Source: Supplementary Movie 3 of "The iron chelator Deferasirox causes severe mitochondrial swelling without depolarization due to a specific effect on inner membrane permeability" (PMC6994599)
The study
The authors examine how DFX, a drug that is toxic to the kidney, acts on mitochondria, using cultured kidney cells, mouse kidney and artificial lipid vesicles.

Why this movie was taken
It belongs to the cell-free experiments. Giant vesicles made of POPC, POPE, cardiolipin and cholesterol (40:30:25:5) model the inner mitochondrial membrane and contain no proteins. They were prepared in PBS pH 7.4 with the pH-sensitive dye pHrodo (red, brighter in acid; some of it binds to the membrane), trapped in a microfluidic chamber, and given PBS with pHrodo and 1 mM DFX, which arrives during the recording. The text describes the outside solution in this experiment as pH 5.7; the movie caption does not give its pH. Single confocal view, no untreated panel. The printed clock runs from 00:00 to 01:10, read as min:s, over 21 frames (about 3.5 s apart). Scale bar 10 µm.

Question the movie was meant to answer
Does DFX affect the pHrodo signal at the membrane or inside the vesicles, or the vesicles themselves, and if so when and where?

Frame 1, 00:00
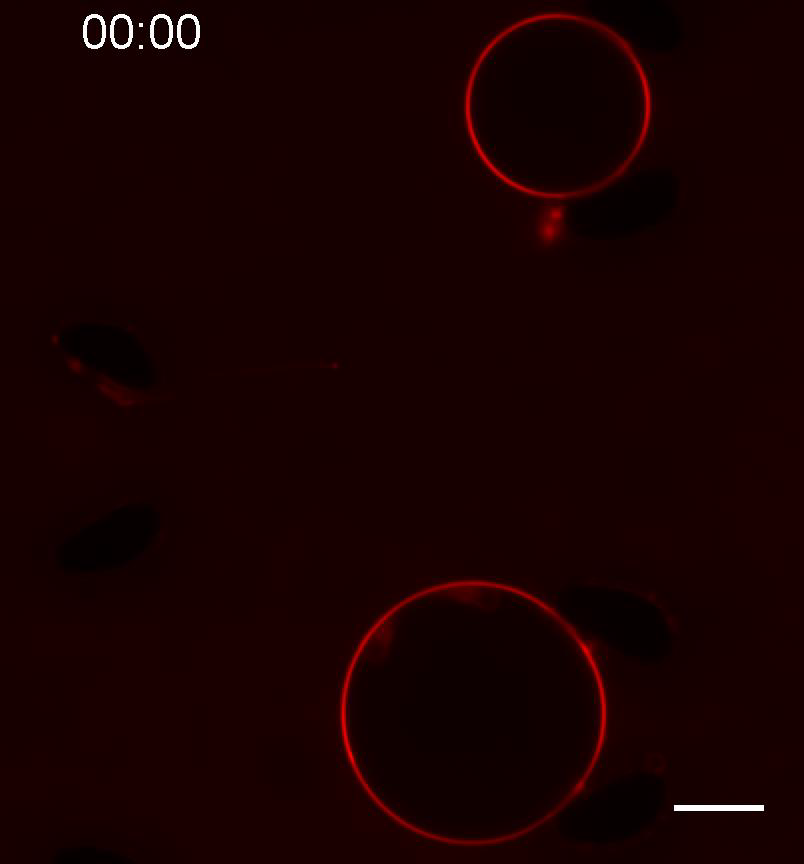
Two giant vesicles, roughly 20 and 29 µm across, are held against the chamber's posts, which appear as dark ovals because they exclude dye. Their bilayers copy the lipid mix of the inner mitochondrial membrane, including its signature lipid, cardiolipin, but contain no respiratory chain, carriers or channels. In a mitochondrion, this membrane must hold back protons so that pumping can build the gradient that drives ATP synthesis. Here nothing pumps, so any effect of DFX must come through the lipid, the solution or the dye itself. DFX is a lipophilic weak acid that could insert into the bilayer, carry protons across it or disturb its packing.

At the start both membranes look intact: the rims are smooth, continuous and nearly circular, with no visible gap or collapse. pHrodo outlines them because some of it binds the membrane, so rim brightness reflects bound dye as well as local pH. Both lumens are only about half as bright as the surrounding solution, though brighter than the dye-free posts. That fits a less acid interior but could also mean less free dye inside. Faint patches lining the larger vesicle, and bright clumps and a thread on the posts, are probably extra lipid. Nothing here shows that DFX has arrived, so this serves as the baseline.

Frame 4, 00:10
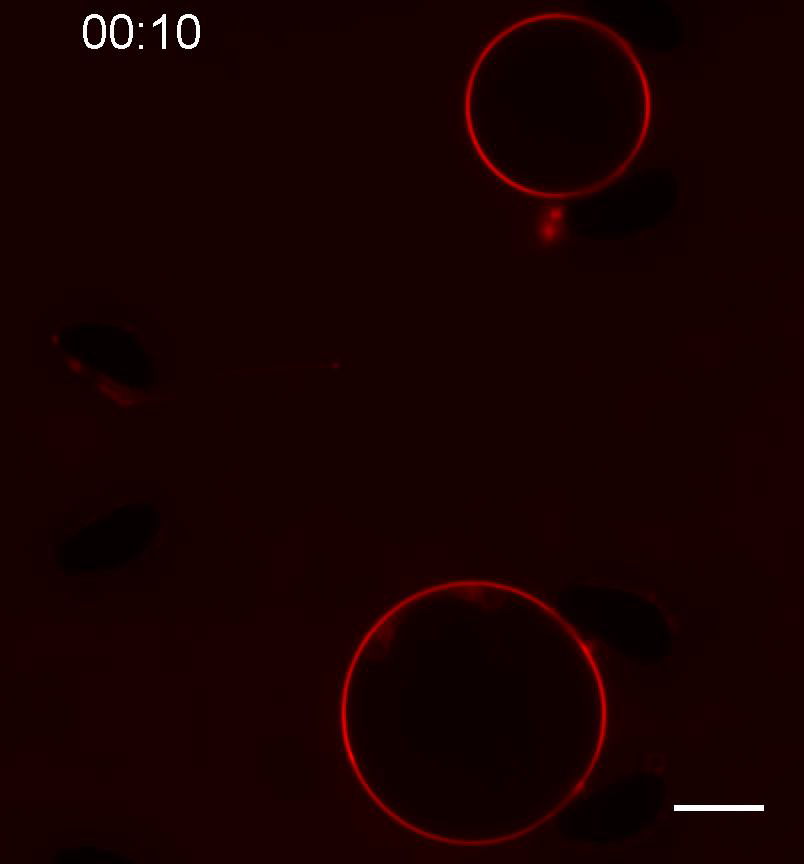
Over these ten seconds both vesicles hold steady. Their membranes keep the same size, circular outline and pHrodo brightness, and the lumens stay darker than the surrounding solution. No sign of DFX acting on the bilayer, or of an acid front reaching it, has appeared yet. Since the outside solution does not brighten either, the drug-containing buffer has probably not arrived in quantity, so this stretch extends the baseline rather than showing that the membrane resists DFX.

The steadiness is still useful. Dye binding to the rims looks settled, and illumination alone causes no obvious bleaching or leakage over this time, so a later rise in signal would be harder to blame on slow dye uptake. Only the faint patches inside the larger vesicle waver in shape while staying at the same sites, as loose lipid tethered to a fluid membrane would do under thermal motion or gentle flow.

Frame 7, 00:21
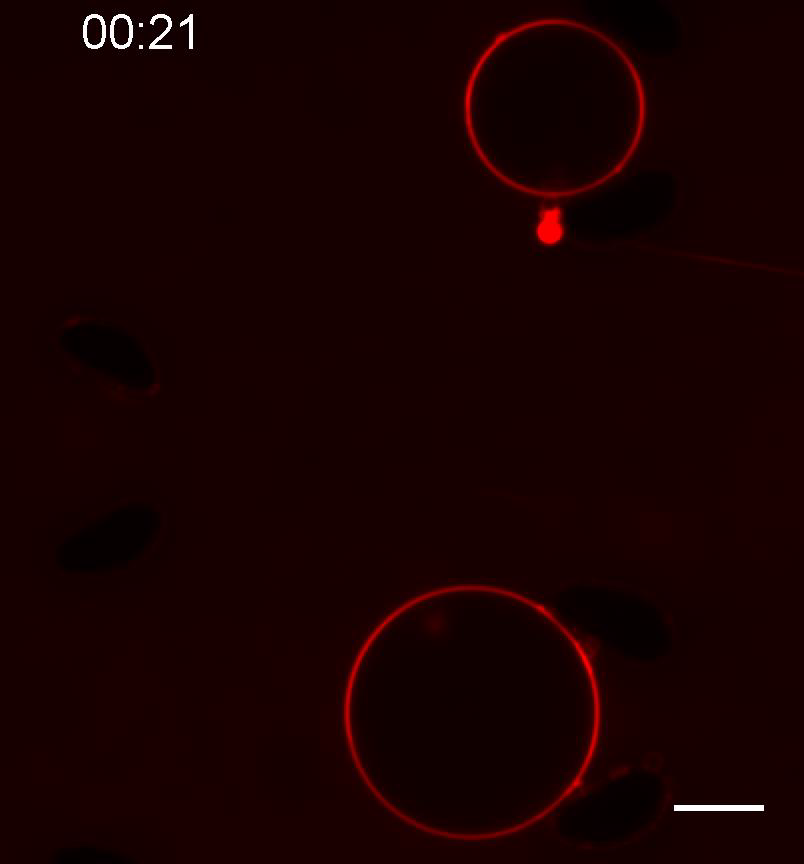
The vesicle membranes stay sealed and show no clear pHrodo response to DFX. Between 00:10 and 00:14 both vesicle outlines narrow by about 3–4%, the lipid clump below the smaller vesicle becomes intensely bright, and the lipid threads and deposits on separate posts change, all in a single step. Everything then holds still to 00:21.

So many unconnected structures changing at once points to a shift of the optical section by a few micrometres, away from the vesicles' equators and into the plane of the clump. The narrower outlines are therefore probably not osmotic shrinkage, and the clump's brightness is not good evidence of acidification. Switching the inflow could have caused the shift by changing pressure in the chamber, but this is a guess.

The surrounding solution and the rims do not brighten, so nothing yet indicates that acid or drug has reached the bilayers. Both lumens remain well below the outside level. The larger one rises slightly in the same step and then stays flat, as expected if a section nearer the vesicle's cap collects more light from out-of-focus membrane. Later sizes and intensities should be compared with 00:14–00:21.

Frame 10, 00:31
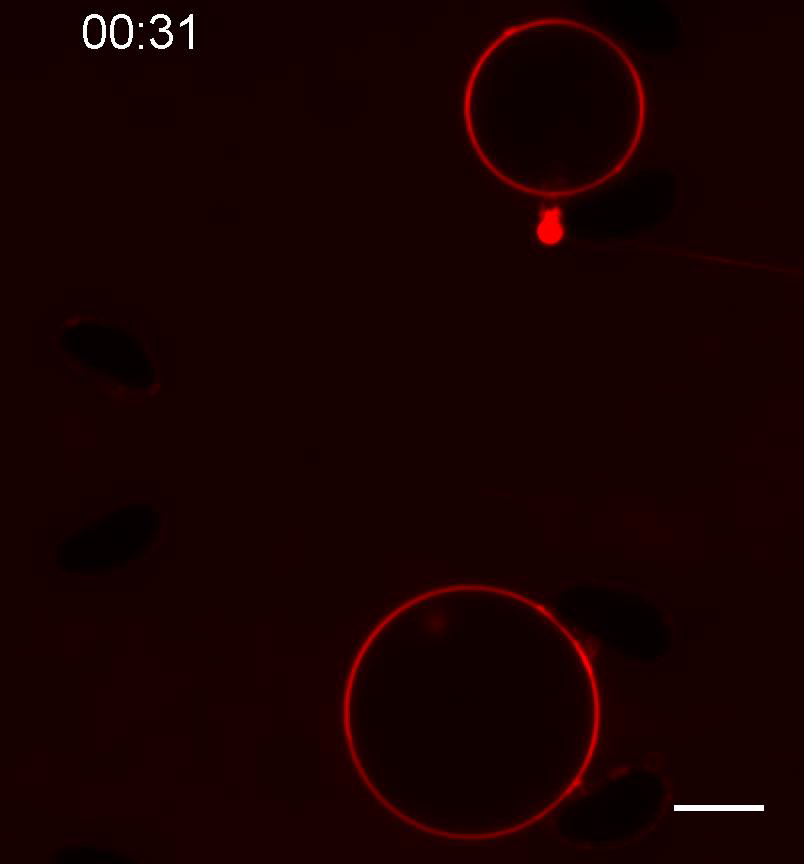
The vesicles still show no response to DFX. Both membranes stay round and continuous at the size they had after the 00:10–00:14 step, and pHrodo is unchanged at the rims, in the lumens and in the solution outside. The steady size supports reading that step as a focus shift, since water leaving a vesicle would more likely narrow it gradually over several frames, although a quick change that then settled is not strictly excluded.

The smaller vesicle's membrane appears to remain fluid: a tiny bright spot on its rim, probably a lipid bud or attached aggregate, slides about 1 µm along the contour, while the spots where the larger vesicle meets its posts stay put. Diffusion, gentle flow or slight rotation of the vesicle could each move it, so it is not a sign of drug action.

With no brightening outside, arrival of the acidic drug solution is still undetected, and these frames cannot yet test whether DFX acts on the bilayer.

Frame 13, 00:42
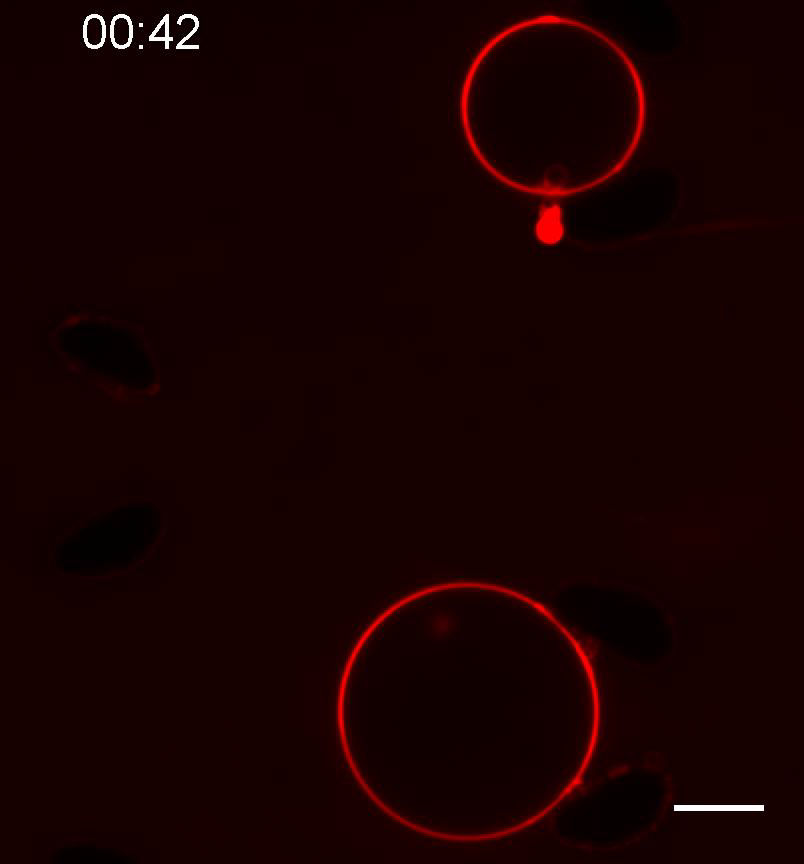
The vesicle membranes now begin to respond. At 00:35 both vesicles back off by about 0.4 µm upstream, their outlines widen by 1–2%, and the thread on a post starts to swing. Flow or pressure has probably changed, though a small return of focus could also widen the outlines. The authors' caption places the arrival of DFX at the membrane at this moment. By 00:39 pHrodo has risen by about a quarter around almost the whole rim of the smaller vesicle but less around the larger one, slightly more on its upper and upstream sides than between its posts. By 00:42 both rims are clearly brighter all round.

The solution outside dims faintly instead of brightening, first upstream of the smaller vesicle and later downstream, which probably marks the new solution passing. The rise is therefore strongest at the lipid. Protons may be gathering at cardiolipin's negative headgroups, or DFX may be acidifying the interface as it partitions into the lipid. Extra dye binding is an alternative, and acidic buffer alone could do this without DFX.

Both lumens also begin to lighten, the smaller from 00:39 and the larger by 00:42. Stray light from brighter membrane could cause this, so it is not yet evidence of entry. The membranes remain closed.

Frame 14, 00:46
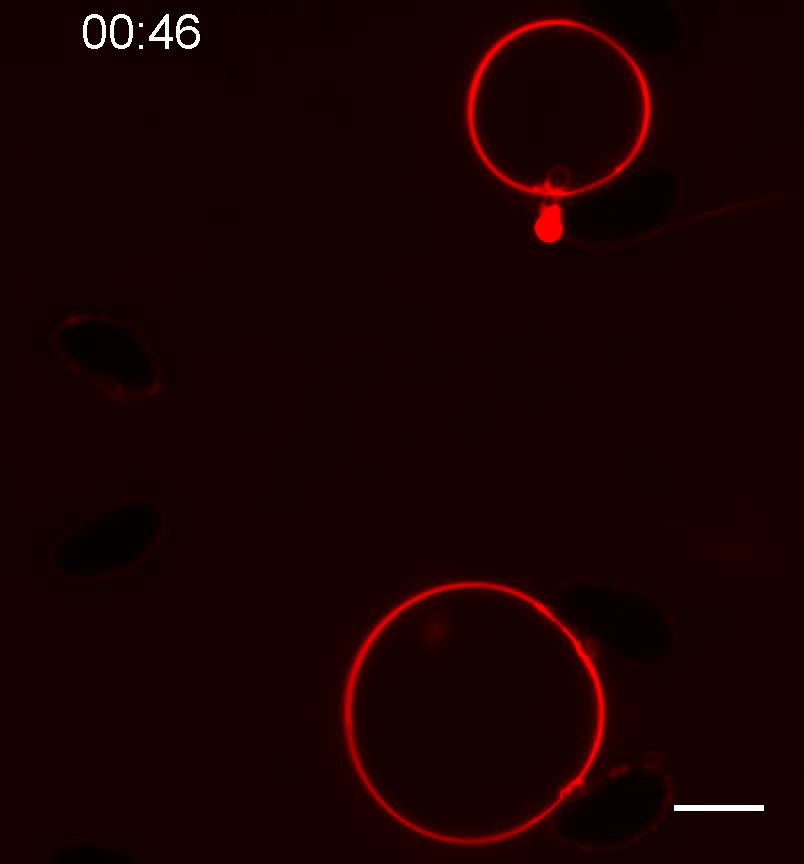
The vesicles are being pushed harder against their posts, which supports the idea that flow is now delivering new solution. Both move together by about 0.6 µm toward the posts, which stay fixed, so this is not stage drift, and the lipid thread swings to another angle. The larger vesicle's membrane yields slightly, with a small kink at one post contact and lipid gathering at the other. It remains closed and close to its previous diameter, as expected of a fluid bilayer under gentle load.

The pHrodo signal at the membranes keeps growing, by roughly another tenth to a quarter around the rims. The broad band on the larger vesicle's upstream side is probably mostly movement or a tilted edge, because its peak falls as it widens. The lumens lighten as well and now lie only slightly below the outside solution, which stays slightly dimmer than before the response. The inside–outside contrast is therefore shrinking. Protons or acid entering would do this, but so would light from the brightening membrane above and below the section, and the lumens rise together with the rims. Whether DFX or acidic buffer causes the change is still unresolved.

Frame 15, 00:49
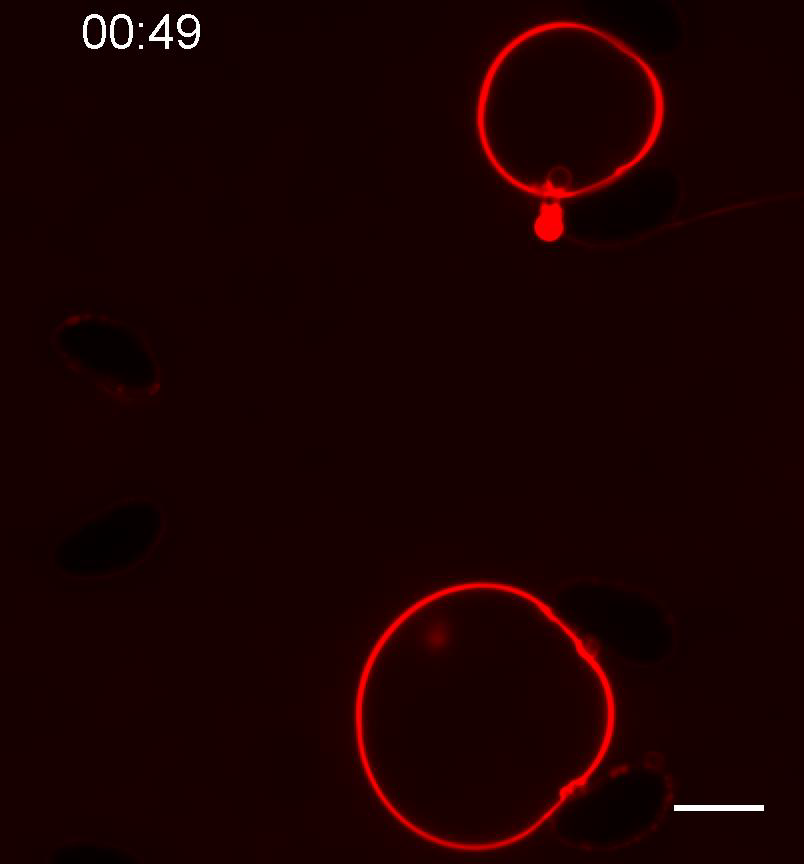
The vesicles are now pressed into the gaps between their posts, and pHrodo has brightened around nearly their whole membranes. Both bodies move about 1 µm further downstream. The larger one flattens against its upper post, bulges into the gap and becomes slightly taller than wide, while the smaller one also loses its circular shape. Stronger flow explains this most simply, but the bilayer must also have some slack area to give. DFX inserting into the lipid could add area or soften it, though that is a guess.

The larger vesicle's upstream rim is now sharper and brighter, so its broad band at 00:46 was probably mostly motion or tilt. Lipid away from the rims brightens too, including the patch within the larger outline, the beads on a post and a tiny vesicle beside it. That favours a response of dye on any lipid surface, although focus could contribute.

Both lumens have now risen to about the brightness of the outside solution. Acidification of the interior would produce this, but the dye-free posts beside the vesicles also lighten, so part is stray light from the bright rims. Out-of-focus membrane could supply the rest, and entry is not established.

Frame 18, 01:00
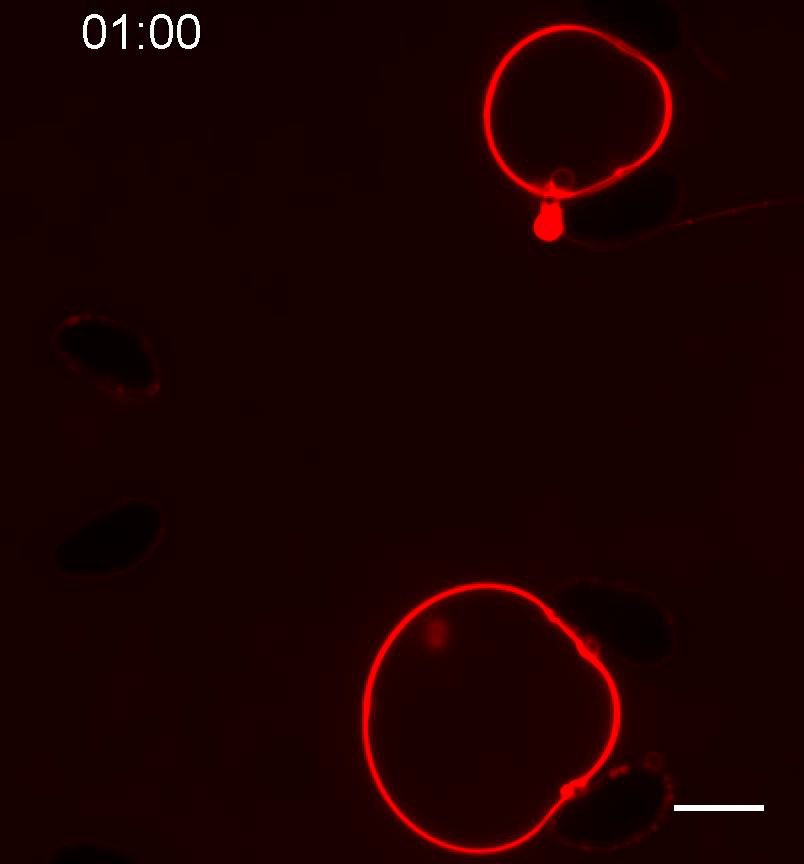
The vesicles settle deeper between their posts, and their membranes hold the load without rupturing. Both slide about another 0.7 µm downstream, mostly by 00:53, and move little between 00:56 and 01:00. The bilayers bend more sharply at the contacts, so both vesicles bulge into the gaps. The larger vesicle's contour keeps its length within about 1%. This needs only a little spare area, perhaps from smoothed undulations or attached lipid; DFX insertion remains possible but is not required.

pHrodo stays high around the whole rims, though much of them is at the display limit, so any further rise could be hidden. The lipid patch within the larger outline is brighter from 00:53 and begins to show two lobes, and the lipid thread becomes more distinct, which fits a response of dye on lipid generally, although focus could contribute.

The lumens climb a little further and level off by 00:56: the smaller matches the outside solution and the larger slightly exceeds it. Neighbouring dye-free posts gain less than half as much as the lumens did, so glare within the plane is not the whole cause. Membrane light from above and below, or acid inside, could make up the difference, and this single section cannot separate them.

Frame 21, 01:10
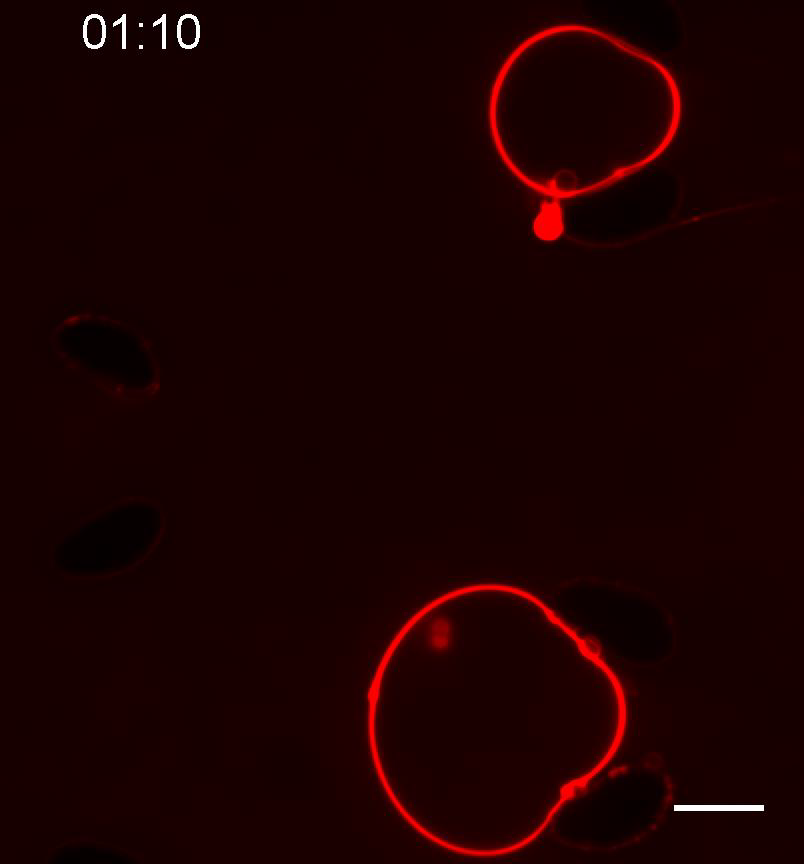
The membranes are still yielding to flow rather than standing at equilibrium. Both vesicles creep another 0.6–0.9 µm downstream. The smaller one becomes more pear-shaped as it is pressed into its gap, yet both bilayers stay closed with little overall change in size. From 01:03 a bright spot appears on the larger vesicle's upstream rim and persists, probably lipid delivered by flow or sliding into view, though a small fold or bud is possible. The two lobes of the lipid patch within that outline become brighter and clearer by 01:10, perhaps through focus.

By the end, pHrodo has risen at the membranes from about 00:39 and stayed high, without rupture. The lumens, about half as bright as the outside at the start, now equal or slightly exceed it and have held steady since 00:56. Acid entry could explain this, but the lumens rose together with the rims, and stray light from brighter membrane explains at least part. The solution outside never brightened lastingly, so its supposed acidity is not visible in the free dye. Without a drug-free acid control, DFX cannot be separated from pH, flow or dye binding.

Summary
These protein-free bilayers show what lipid alone can do when DFX solution arrives: bind dye, sense interfacial pH and yield to force. From 00:00 to 00:10 both vesicles stayed round, with steady pHrodo at the membrane and lumens about half as bright as the outside. The narrowing and sudden clump brightening between 00:10 and 00:14 were probably a focus shift, and nothing followed until 00:35, when both vesicles backed off slightly upstream and a lipid thread began to swing. pHrodo then rose at the membranes, clearly at 00:39 around the smaller vesicle and by 00:42 around both. By 00:49 it was high around nearly the whole rims, and it stayed high to 01:10. The lumens rose together with the rims from 00:39–00:42, reached the outside level by about 00:49 and levelled off by 00:56. The outside solution dimmed faintly from 00:39, upstream first, and then largely recovered. From 00:46 both vesicles moved downstream and bulged into the gaps between posts without rupture. Flow probably supplied both the new solution and the force. Acidification of the interface, DFX partitioning and added dye binding could all contribute to the membrane signal.

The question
Partly answered. pHrodo rises at the membrane during drug delivery: compare 00:21 with 00:42, 00:49 and 01:10. The first clear rise, at 00:39, follows the arrival time of 35 s given in the caption. The lumens also rise, from about half the outside brightness to equal or slightly above it. Whether that is acid inside is open: dye-free posts beside the vesicles lighten less than half as much, so glare explains part, and out-of-focus membrane could supply the rest. In other vesicles, buffer strongly affects how far a weak acid lowers the internal pH (PMC6406578). The vesicles shift and deform from 00:46 but remain closed through 01:10, so there is no visible lysis. Cause is not answered. The outside pH may also have fallen to 5.7, flow changed, and no drug-free panel is shown. The movie therefore fits a DFX effect at the membrane but does not establish one, nor show that DFX makes the bilayer leaky.

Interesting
1. A small ring is resolved within the smaller vesicle's outline beside the lipid clump by 00:42 and persists to 01:10. In other work, local acid delivery made cardiolipin vesicles form inward tubes (PMC8306996). However, a blurred glow lies at the same place from 00:14, so an existing small vesicle coming into focus is more likely. Confidence in budding is low. Z-stacks, plus vesicles without cardiolipin, would test it.

2. Both vesicles bend around their posts without bursting (00:49–01:10), which suggests spare membrane area or low tension. The larger one's contour keeps its length within about 1%, so added area is not evident in this section. Flow surely matters; softening by DFX is a guess. Micropipette aspiration with and without DFX, at matched pH and osmolarity, would separate them.

3. Lipid elsewhere brightens too: beads on a post and a tiny vesicle beside it are brighter at 00:49 and 01:10 than at 00:21. This suggests that the response belongs to dye on lipid generally and needs no giant vesicle. Confidence is moderate because focus may also have changed. Supported bilayers imaged with pHrodo and a pH-insensitive lipid dye, given acid or DFX separately, would test this.

